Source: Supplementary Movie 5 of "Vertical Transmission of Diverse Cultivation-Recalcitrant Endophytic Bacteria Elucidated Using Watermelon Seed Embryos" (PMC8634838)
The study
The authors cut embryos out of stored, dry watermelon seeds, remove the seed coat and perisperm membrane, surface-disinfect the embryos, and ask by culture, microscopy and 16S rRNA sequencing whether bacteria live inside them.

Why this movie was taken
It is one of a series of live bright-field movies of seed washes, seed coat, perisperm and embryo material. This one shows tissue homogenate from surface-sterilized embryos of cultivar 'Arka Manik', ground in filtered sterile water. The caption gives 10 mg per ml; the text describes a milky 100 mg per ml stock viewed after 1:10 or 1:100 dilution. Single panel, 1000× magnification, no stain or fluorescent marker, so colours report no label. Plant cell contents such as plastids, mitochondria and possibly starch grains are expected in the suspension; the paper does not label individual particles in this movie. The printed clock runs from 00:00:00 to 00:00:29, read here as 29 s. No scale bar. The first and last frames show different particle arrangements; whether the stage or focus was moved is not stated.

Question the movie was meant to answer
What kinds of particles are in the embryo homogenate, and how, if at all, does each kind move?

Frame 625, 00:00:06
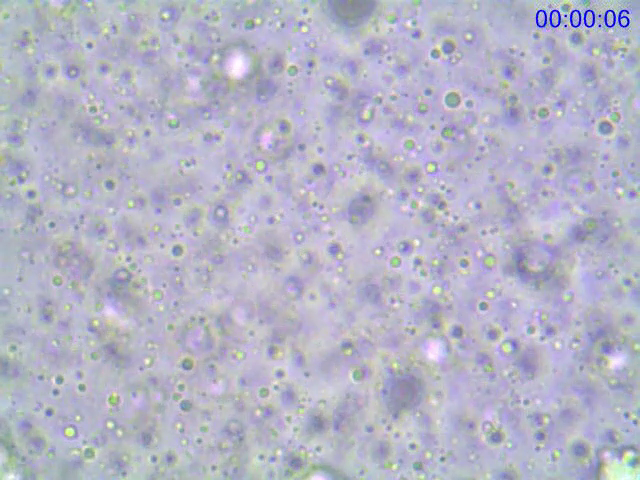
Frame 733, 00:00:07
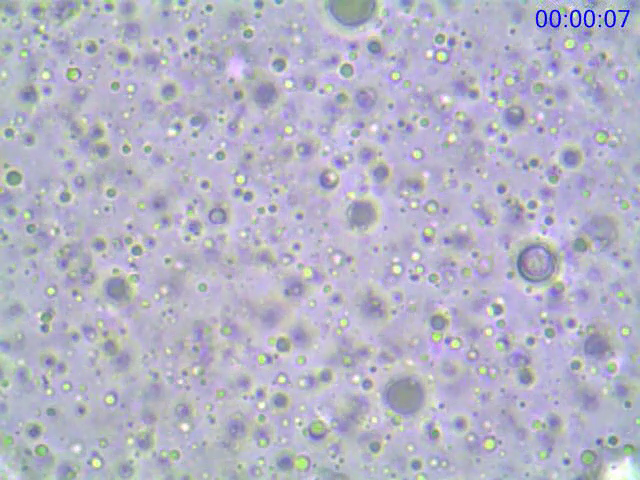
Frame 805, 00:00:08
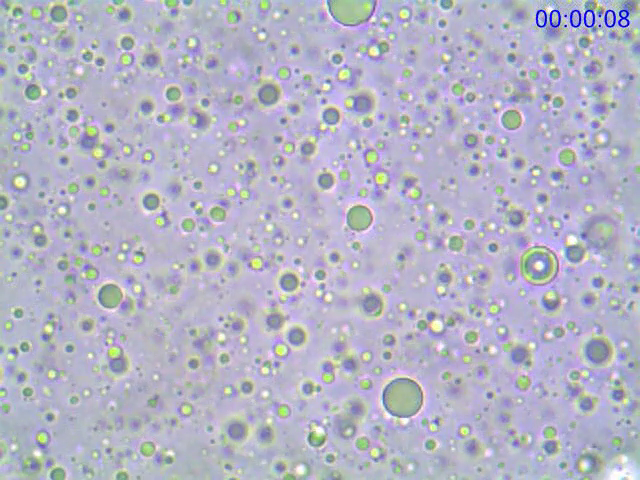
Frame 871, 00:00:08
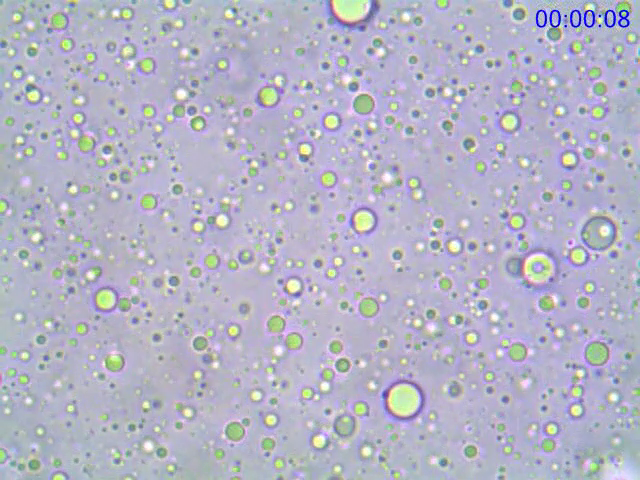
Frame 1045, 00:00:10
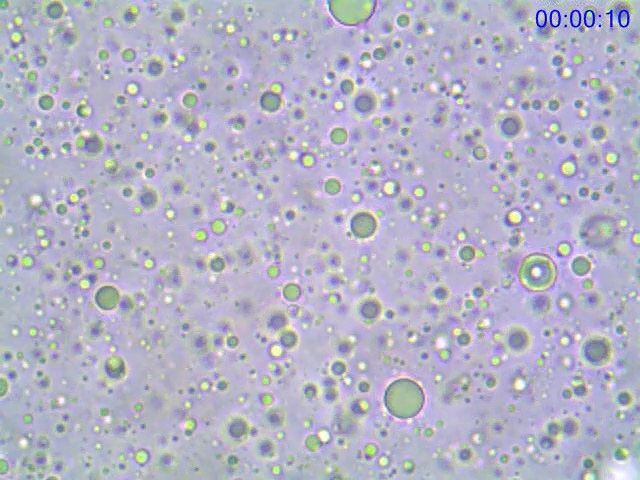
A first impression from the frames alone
The two layers may be a density sorting: oil risen to the objective side, denser storage bodies settled on the far side. Seen: as focus moves into the first layer (about 625-934), its bodies go dark, then even, then bright-centred. As focus moves into the second layer (about 1159-1528), its bodies go the opposite way, bright, then even, then dark. Known: in transmitted light, a body more refractile than water acts as a converging lens, so it is bright when the focal plane is on its objective side and dark when the plane is on its condenser side. Inference: the first layer lies nearer the objective and the second nearer the condenser, so the focus direction is less unknown than the notes say. On an upright stand, usual for 1000x bright field, the first layer would be under the coverslip and the second on the slide. The first layer (crowded, smooth, round, separate) would then be floating oil. The second (fewer, often joined, some angular or elongated) would be bodies denser than water, such as protein bodies or starch. The movie would then contain a density test that the authors did not need a label to run.

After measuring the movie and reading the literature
Oil probably floats, dense bodies sink in seed extract
In one microscope field of ground watermelon embryo, focusing up and down shows two separate layers of bodies, smooth round droplets that are probably oil on the cover-glass side and denser-looking storage bodies on the slide side, but no stain or flipped slide has tested what they are or why they parted.

What is missing comes first: no slide was flipped, no depth recorded, nothing stained. Buoyancy and the identity of the bodies are inferred, and from one swept field.

Oilseed embryos store oil and protein. Ground in water, oil should rise and protein bodies sink. Does Movie 5 show this under the coverslip?

The observation holds. The focus travels into a crowded layer of smooth discs, A, then back through the sample into a sparser layer, B, of often joined bodies. Of 106 tracked A bodies, 87 turned once from dark to bright on approach and 91 turned back on leaving; 37 of 58 B bodies turned once from bright to dark, though only 16 could be scored on the return. The layers do not differ in optical sign: the sweep reversed. Beyond A the blur is mainly bright, beyond B mainly dark.

Which side is up? More refractive bodies are bright when focus is nearer the objective (established knowledge), so A is on the objective side. The Methods name a Leica DM2000, an upright stand, so A lies under the coverslip. In the testa movie, as brown fragments, presumably settled, blur away, two traced droplets go from dark to bright, though droplets there sit at several depths. The embryo-section movie repeats the droplet layer on the same side, while bodies resembling B sit inside cells; two such bodies, traced, showed no reversal. Perisperm and seed-wash movies lack the layer in the frames viewed.

Bodies on glass should centre nearer mid-sample when larger. In B they do on approach (n=25, p=0.01), not on return (n=12, p=0.77). In A the test is not significant (p=0.26, 0.14). Shape differs when outlines are pooled, not in single frames. The size test could not in any case tell settling from sticking.

Best reading: oil floating, denser storage bodies settled. Inclusions of opposite contrast in some A droplets fit water trapped in oil. Protein bodies are likelier than starch for B on general knowledge only. Selective sticking remains possible.

In the passages read the paper names plastids, mitochondria and possibly starch, not oil; its phase-contrast figure labels B-like bodies as plastids and mitochondria. Density separation of ground oilseed is ordinary. What is left as new is small: one movie in which the upper droplets are probably not the organelles named. Whether tiny oil bodies pass for bacteria was not tested. Turning the slide over, Nile red, a protein dye and iodine would settle it.

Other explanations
Causes (sum to 1 with density sorting 0.7): 1. Selective adhesion to the two glasses, 0.2. For: the wall test does not separate it from settling, since stuck bodies show the same size order. Against: the two sides carry different populations, and Movie 4 again has droplets on the objective side. 2. Layers in reversed order because bodies are less refractive than water, or an inverted stand, 0.05. Against: DM2000; inclusions in A droplets have opposite contrast to their hosts, as water in oil would; Movie 2, 2 droplets. 3. Optical or tracking effect or other cause, 0.05. Against: separate sets of bodies at different xy positions. Material: A as plastids or mitochondria (0.1), against: smooth discs, wide size range, inclusions; A as something else, 0.1. B as starch, plastids or mixed bodies (0.45 together): nothing in the movies separates these from protein bodies; only general knowledge of cucurbit embryos favours protein.

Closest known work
Nearest opened: PMC8961559 (in part): ground sunflower seed in water parts by density into oil-body cream, water and dense pellet. Same principle; differs in species and in using a centrifuge, not a microscope mount. Left as new: only that a watermelon embryo homogenate movie shows two layers consistent with this, unremarked by its authors. PMC8967353 (opened in part): same group, watermelon embryos included, motile particles read as intracellular bacteria; passages returned do not treat oil droplets. PMC4038436 (opened in part): the group's imaging method, DM2000 with vertical focusing. Abstract or opening only, not opened: PMC5095225, PMC3883284, PMC3639247, on oil and protein bodies as seed reserves.

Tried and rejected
First tracking script gave no output, replaced. The mirrored size test came out non-significant in A on both passes, and in B on return. Shape tests: all sizes p=0.10, large bodies in one frame p=0.23 and 0.52. Bright/dark spot counts were less clear than skewness. In Movie 4 the second-field droplet trace failed to lock on, and neither of two in-cell bodies reversed. Searches for watermelon oil bodies, the defocus sign, and published criticism of the bacterial reading found no direct match.

